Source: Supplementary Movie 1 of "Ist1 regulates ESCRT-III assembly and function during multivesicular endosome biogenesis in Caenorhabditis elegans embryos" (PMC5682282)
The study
The authors use the C. elegans germline and newly fertilized embryos, with live imaging and electron microscopy, to study how membrane proteins are sorted by the ESCRT machinery and how multivesicular endosomes form around the oocyte-to-embryo transition.

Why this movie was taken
It is part of the basic description of how membrane proteins behave at this transition, with no ESCRT depletion described. A living transgenic hermaphrodite stably expresses Rme2::GFP, the worm LDL receptor tagged with GFP; the receptor is needed for cholesterol uptake in oocytes. Brightness reports where the tagged receptor is and how much is present. It is a single greyscale panel from time lapse confocal imaging of oocytes and embryos inside the animal. For live imaging, animals were immobilized with polystyrene beads on an agarose pad under a coverslip. There are 147 frames; the frame interval and scale are not given, and no clock or scale bar is visible in the first and last frames.

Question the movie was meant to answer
What are the location and level of Rme2::GFP in oocytes and early embryos, and do they change over time around ovulation?

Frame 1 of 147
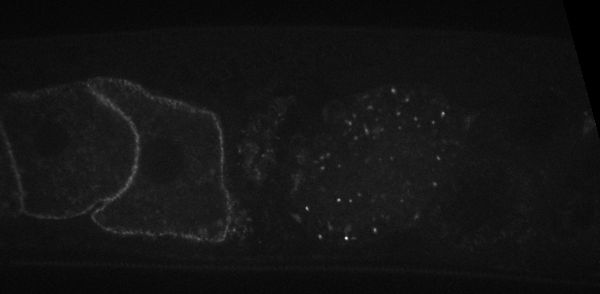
The proximal gonad of this hermaphrodite works as an assembly line. Oocytes mature in single file, and the one nearest the spermatheca (the -1 oocyte) is ovulated into it, fertilized by stored sperm and passed to the uterus as an embryo. RME-2, an LDL-receptor family protein, sits on the growing oocyte's surface, where it is known to bind yolk lipoprotein and bring cholesterol and other lipid in by clathrin-mediated endocytosis, normally recycling for further rounds. A fertilized embryo no longer takes up yolk, so the receptor could be removed from its surface and sorted by ESCRT into multivesicular endosomes for degradation. The movie asks when that switch occurs relative to ovulation.

At present the two most proximal oocytes hold Rme2::GFP mainly at the cell surface, with only faint, fine cytoplasmic signal, probably endosomes. The line is strongest where they abut, at least partly because two membranes lie together. Each has a dark, rounded central area, probably the nucleus, so the -1 oocyte appears not yet ovulated. The dim, patchy region beyond it is probably the spermatheca. Past that, what is most likely a young uterine embryo lacks a surface outline and carries Rme2::GFP in scattered bright puncta, consistent with receptor already internalized into endosomes.

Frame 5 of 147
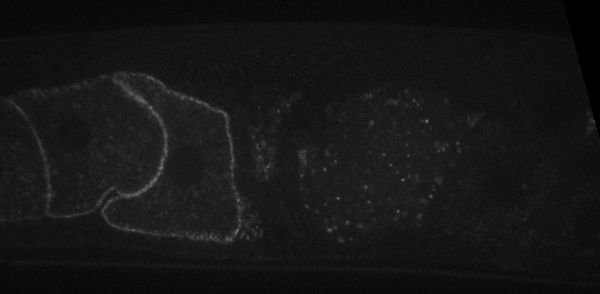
The oocyte row is being pushed toward the spermatheca, but ovulation has not begun. The -2 oocyte and the cell behind it advance together, while the leading face of the -1 oocyte moves less. The -1 oocyte therefore shortens along the gonad axis as its neighbour bulges into it. Structures farther along the uterus hardly shift, so this is not just the whole worm drifting. Contraction of the surrounding sheath cells is a likely cause, with pressure from oocytes behind another possibility; neither is labelled.

Rme2::GFP stays on the oocyte surfaces throughout, so deformation alone does not trigger its uptake. Where the -1 and -2 oocytes part at one edge, the single bright line splits into two thinner ones, supporting the view that both membranes carry receptor. The -1 oocyte keeps its dark central area, probably the nucleus.

In the embryo, receptor remains in puncta without a surface outline. Their pattern changes every frame, probably from endosomes moving through the focal plane, so degradation cannot be judged yet.

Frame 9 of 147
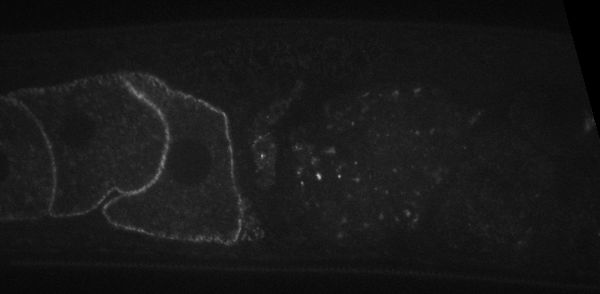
The oocytes have paused: after the earlier push, the -1 and -2 cells keep nearly the same shape and shared boundary, and only the membrane behind the -2 oocyte shifts slightly toward the spermatheca. The -1 oocyte's dark nucleus becomes a crisp, round disc, probably partly because focus changed. This suggests its nuclear envelope is still intact, so the cell has probably not reached the envelope breakdown that in this species precedes ovulation by minutes.

Rme2::GFP remains on the oocyte surface with no build-up of cytoplasmic puncta, so the receptor is still retained there or recycled as fast as it is taken in. Where the -1 oocyte's upper surface broadens into a granular patch, the optical section is probably grazing the membrane.

In the embryo, fewer scattered puncta stand out, while several larger, brighter ones lie near its spermathecal end. Endosomes may be clustering or fusing there, but a change of focal plane could give the same pattern, so this is not evidence of degradation.

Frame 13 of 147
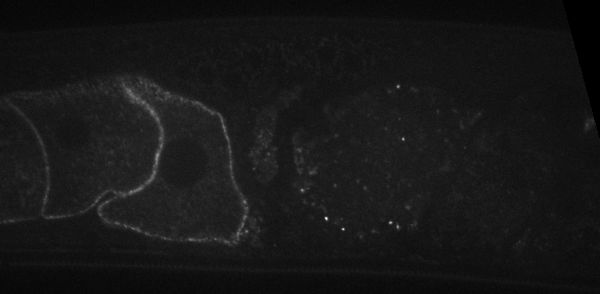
The push on the oocyte row has relaxed: the -2 oocyte and the boundary behind it slip back slightly from the spermatheca, while the lower part of the -1 oocyte's leading face bulges forward, so this cell regains some length along the gonad. Midway, the -2 oocyte's outer edge briefly dents inward and its membranes blur, then recovers. This fits a short sheath contraction, although the sheath is unlabelled. The -1 nucleus stays round and distinct, so nuclear envelope breakdown is still not evident, and Rme2::GFP remains at the surface through these shape changes.

In the embryo, the larger puncta noted near the spermathecal end do not persist as a group, so that was probably not stable endosome clustering. The few brightest puncta now lie mostly along the embryo's periphery, possibly endosomes just beneath the cortex. Fewer puncta are visible overall, but they change so much between frames that motion or focus could explain this as readily as receptor loss.

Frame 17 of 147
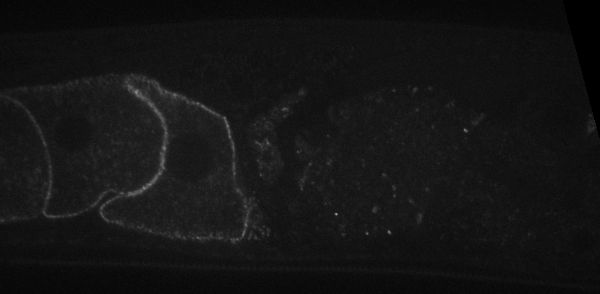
The -1 oocyte is still waiting outside the spermatheca, with no sign yet that it is maturing. Its nucleus stays a dark disc with no sustained loss of contrast against the cytoplasm; the rim looks softer, probably as focus shifts slightly. Nothing here points to nuclear envelope breakdown.

The oocytes creep slightly forward together with the probable spermatheca, so the space between them is not closing and ovulation has not begun. Rme2::GFP still outlines the -1 oocyte without an obvious rise in cytoplasmic puncta, so receptor is still held at, or returned to, the surface. The grainy patch at the lower leading corner lies outside the unbroken outline and moves with it. It may be adjoining tissue such as the distal end of the spermatheca, although membrane sloping through the section remains possible.

In the embryo, the brightest puncta have lost roughly half their contrast since frame 13 while the oocyte outline has kept its brightness. That is a first hint that internalized receptor is being degraded, although puncta leaving this single section could give the same result.

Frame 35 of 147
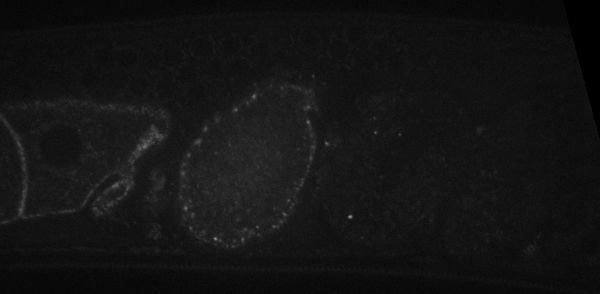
The -1 oocyte has been ovulated, and its receptor distribution changed as it left. Until frame 32 it waited with a dark nucleus and a nearly continuous Rme2::GFP outline. It then rounds up, and at frame 34 a narrow constriction, probably the neck of the spermatheca, separates it from the next oocyte, whose leading membrane is drawn into the same neck. By frame 35 it is a smooth oval lying where the grainy, collapsed tissue had been, so it is probably inside the stretched spermatheca. Its dark nuclear area blurs at frames 33-34 and is gone at 35, consistent with envelope breakdown, though the section could miss it.

Rme2::GFP breaks into beads along and just inside the periphery by frame 34, with more diffuse signal in the cytoplasm. This probably marks receptor gathering at the cortex and entering endosomes as recycling no longer keeps pace. The remaining oocyte keeps a continuous rear boundary, so focus alone is an unlikely explanation. Fertilization itself cannot be seen.

In the older embryo, now poor in bright puncta, a dark disc shifts from the uterine end toward the centre over frames 27-31. This is probably pronuclear migration, so receptor loss there is well advanced before first cleavage.

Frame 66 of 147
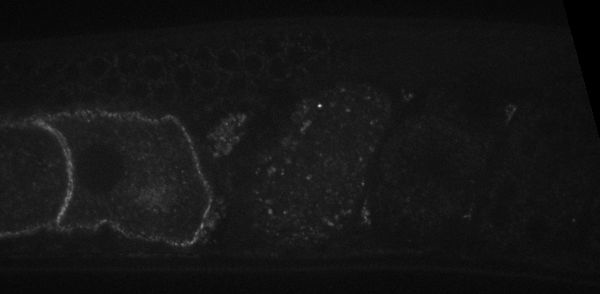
The newly ovulated cell, presumably now an embryo, clears Rme2::GFP from its surface in two steps. As it moves past the spermatheca's uterine exit around frames 38-40, the cortical beads give way to larger bright puncta spread through the cytoplasm, while a thin, smooth line of receptor still encloses the whole cell. That line persists to about frame 51, survives mainly on the uterine-side face at 52, and is gone at 53. Internalization is thus largely under way before the last surface receptor disappears, and that last step is abrupt. Removal of maternal membrane proteins is known to follow fertilization by roughly 15 minutes (PMC10817901), so this may be a timed endocytic event.

The puncta then dim, losing about half their contrast between frames 57 and 66 while the oocyte membrane stays much brighter. Degradation has probably begun, although focus could contribute. The older embryo beyond has almost no puncta left.

The spermatheca reappears as a small grainy body between the embryo and the row. The new -1 oocyte has filled out: its slack leading face is smooth and keeps its receptor outline. A diffuse haze becomes clear ahead of its intact nucleus from about frame 51-55, perhaps endosomes or newly made receptor. Neighbouring cells therefore treat the same receptor differently.

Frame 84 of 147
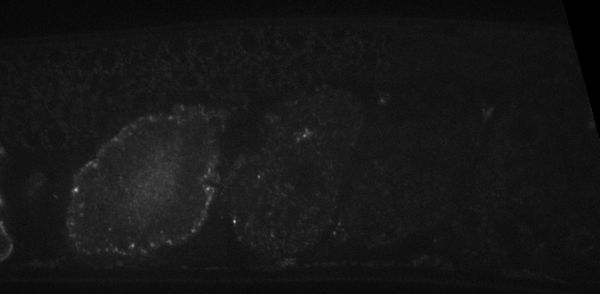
The second oocyte has now been ovulated, and its Rme2::GFP has undergone the same switch as the first. Through frame 82 this cell kept a large nucleus and a continuous receptor outline. At 83 its rear is pinched to a neck and the nucleus has blurred; by 84 it is a free oval with no visible nucleus and receptor in cortical beads. Between those two frames it jumps forward by about 40% of its length, against an embryo that hardly moves, and occupies the place of the grainy body, which is no longer seen as a separate mass. That fits entry into the spermatheca, which sheath cells are known to pull over the oocyte as they push it in (PMC7340503).

The repeat makes focus an unlikely cause. The central haze is not new, however: it was already present ahead of the intact nucleus throughout this interval, so it precedes ovulation, and the beads mark the switch more closely.

The first embryo's puncta shrink to fine grains, consistent with degradation. A dark disc appears near its uterine end about frame 74 and reaches the middle by 80, beside an indentation. This is probably pronuclear migration with pseudocleavage, supporting successful fertilization. Bright clusters flank the disc at 80, perhaps endosomes gathering around the pronuclei; the disc is gone by 84.

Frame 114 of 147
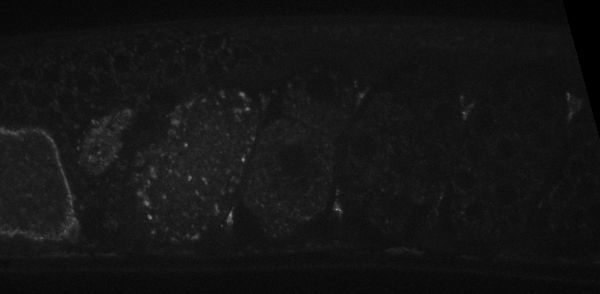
The second ovulated cell has repeated the first one's receptor clearance, so this looks like a standard step of the oocyte-to-embryo transition. The grainy, folded tissue that returns between it and the oocyte row by frame 92 is probably the emptied spermatheca, placing this presumed embryo in the uterus. By frames 88-92 the cortical beads have been replaced by larger, bright internal puncta, while a thin, smooth surface line still encloses the cell; that line fades at 101 and is gone at 102, 18 frames after the cell was first seen free, nearly the same delay as in the first. The puncta then lose about half their contrast by frame 114, many now near the periphery. Since the neighbouring oocyte's receptor outline stays just as bright, bleaching or focus alone is unlikely. Degradation in multivesicular endosomes is the likely explanation, but sorting into internal vesicles is not resolved here.

The new -1 oocyte has expanded its pointed leading end into a broad face, keeping Rme2::GFP at its surface.

The first embryo has divided. It is one elongated body at frame 88 and shows two rounded halves meeting at a notch by about 92, so this is probably first cleavage, following the earlier pseudocleavage. Later a dark disc, probably a nucleus, is seen in each half. It has lost nearly all its puncta.

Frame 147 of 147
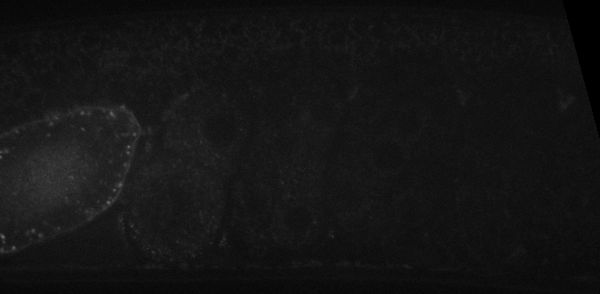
A third oocyte has entered the spermatheca, and its receptor again reorganizes as it goes in. A diffuse central haze is present in the waiting cell from about frames 118-126, and remains, with fluctuations, while Rme2::GFP forms a continuous surface line. As in the second oocyte, the haze therefore precedes fertilization. It could be receptor gathering in endosomes, which is known in maturing oocytes just before fertilization (PMC10817901), or a slower feature of the -1 position; the nucleus lies outside the visible part of the cell.

Entry is abrupt. At frame 143 the oocyte's front has pushed into the collapsed tissue ahead, supporting its identity as spermatheca, and its upper side is pinched, probably by the entrance. The outline turns grainy at 143-144, and by 147 beads lie just inside a thin remaining line, as expected if endosomes are budding inward.

The second embryo follows the first one's course. Its puncta fade to fine grains by about frame 129 beside a steady oocyte outline, consistent with degradation; later dimming affects the whole field. A dark disc moves from its uterine end toward the middle over frames 121-128, probably pronuclear migration, and from frame 137 it becomes two lobes, probably first cleavage. Receptor is thus largely gone before the embryo divides.

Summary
Oocytes use RME-2 at their surface to take up yolk lipoprotein, and the embryo then disposes of the receptor. Waiting oocytes kept a continuous Rme2::GFP outline even when pushed and dented (frames 1–32). Three were ovulated in turn, each abruptly: the first was squeezed free at frames 33–35, the second at 83–84, and the third entered the probable spermatheca at 143–147. Each time, the smooth outline gave way to cortical beads within a few frames. In the first two cells, larger internal puncta followed by about frames 38–42 and 88–92 as the cell passed to the uterus, inside a thin surface line. That line disappeared at frames 53 and 102, 18–19 frames after ovulation in both. The puncta then lost about half their contrast (57–66, 98–114) and became fine grains. Endocytosis without matching return, then degradation, best explains this order. Both embryos then showed a dark disc moving inward (74–82, 121–128), probably pronuclear migration, and two lobes (about 92 and 137), probably first cleavage. The frame interval is unknown. If residence in the spermatheca took the usual 3–5 minutes (PMC7340503), the 5–6 frames seen here suggest roughly 0.5–1 minute per frame.

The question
Location is answered clearly: Rme2::GFP lies mainly on the oocyte surface (frames 1–32), moves to cortical beads at ovulation (34–35, 84, 144–147) and then to internal puncta in embryos (38–66, 88–114). Three ovulations agree, and neighbouring oocytes kept their outlines in the same frames, so focus is an unlikely cause.

Level is answered partly. Embryonic puncta fade (57–81, 98–129) while oocyte membrane stays bright, and most are gone before first cleavage, which supports degradation. But total receptor was not measured, one section can miss puncta, and the whole field dims late. The movie does not show ESCRT sorting or the moment of fertilization, so the trigger remains open.

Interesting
First, a central haze appears in the waiting oocyte well before ovulation: from about frames 51–55 in the second oocyte, ahead of an intact nucleus, and from about 118–126 in the third. GFP-tagged RME-2 is known to gather in endosomes of maturing oocytes before fertilization (PMC10817901), but the long lead here could also mean a slower change with growth. I am sure of the order, less of the cause. Endosome and ER markers, and sperm-deficient animals with maturation induced, would test this.

Second, receptor leaves the surface in two steps. Puncta coexist with a thin smooth line (38–52, 88–101), which then vanishes within one or two frames at nearly the same delay in both embryos. It may be a timed endocytic event, perhaps tied to meiotic progress. The timing is clear, the link a guess. Volume imaging with plasma membrane, clathrin and chromosome markers would help.

Third, the oocyte row was pushed forward and relaxed without ovulation (frames 1–13). Sheath contractions may need a maturation signal or an open spermatheca to succeed. The movement is clear, its source a guess. Labelling sheath actomyosin and the spermatheca would test it.

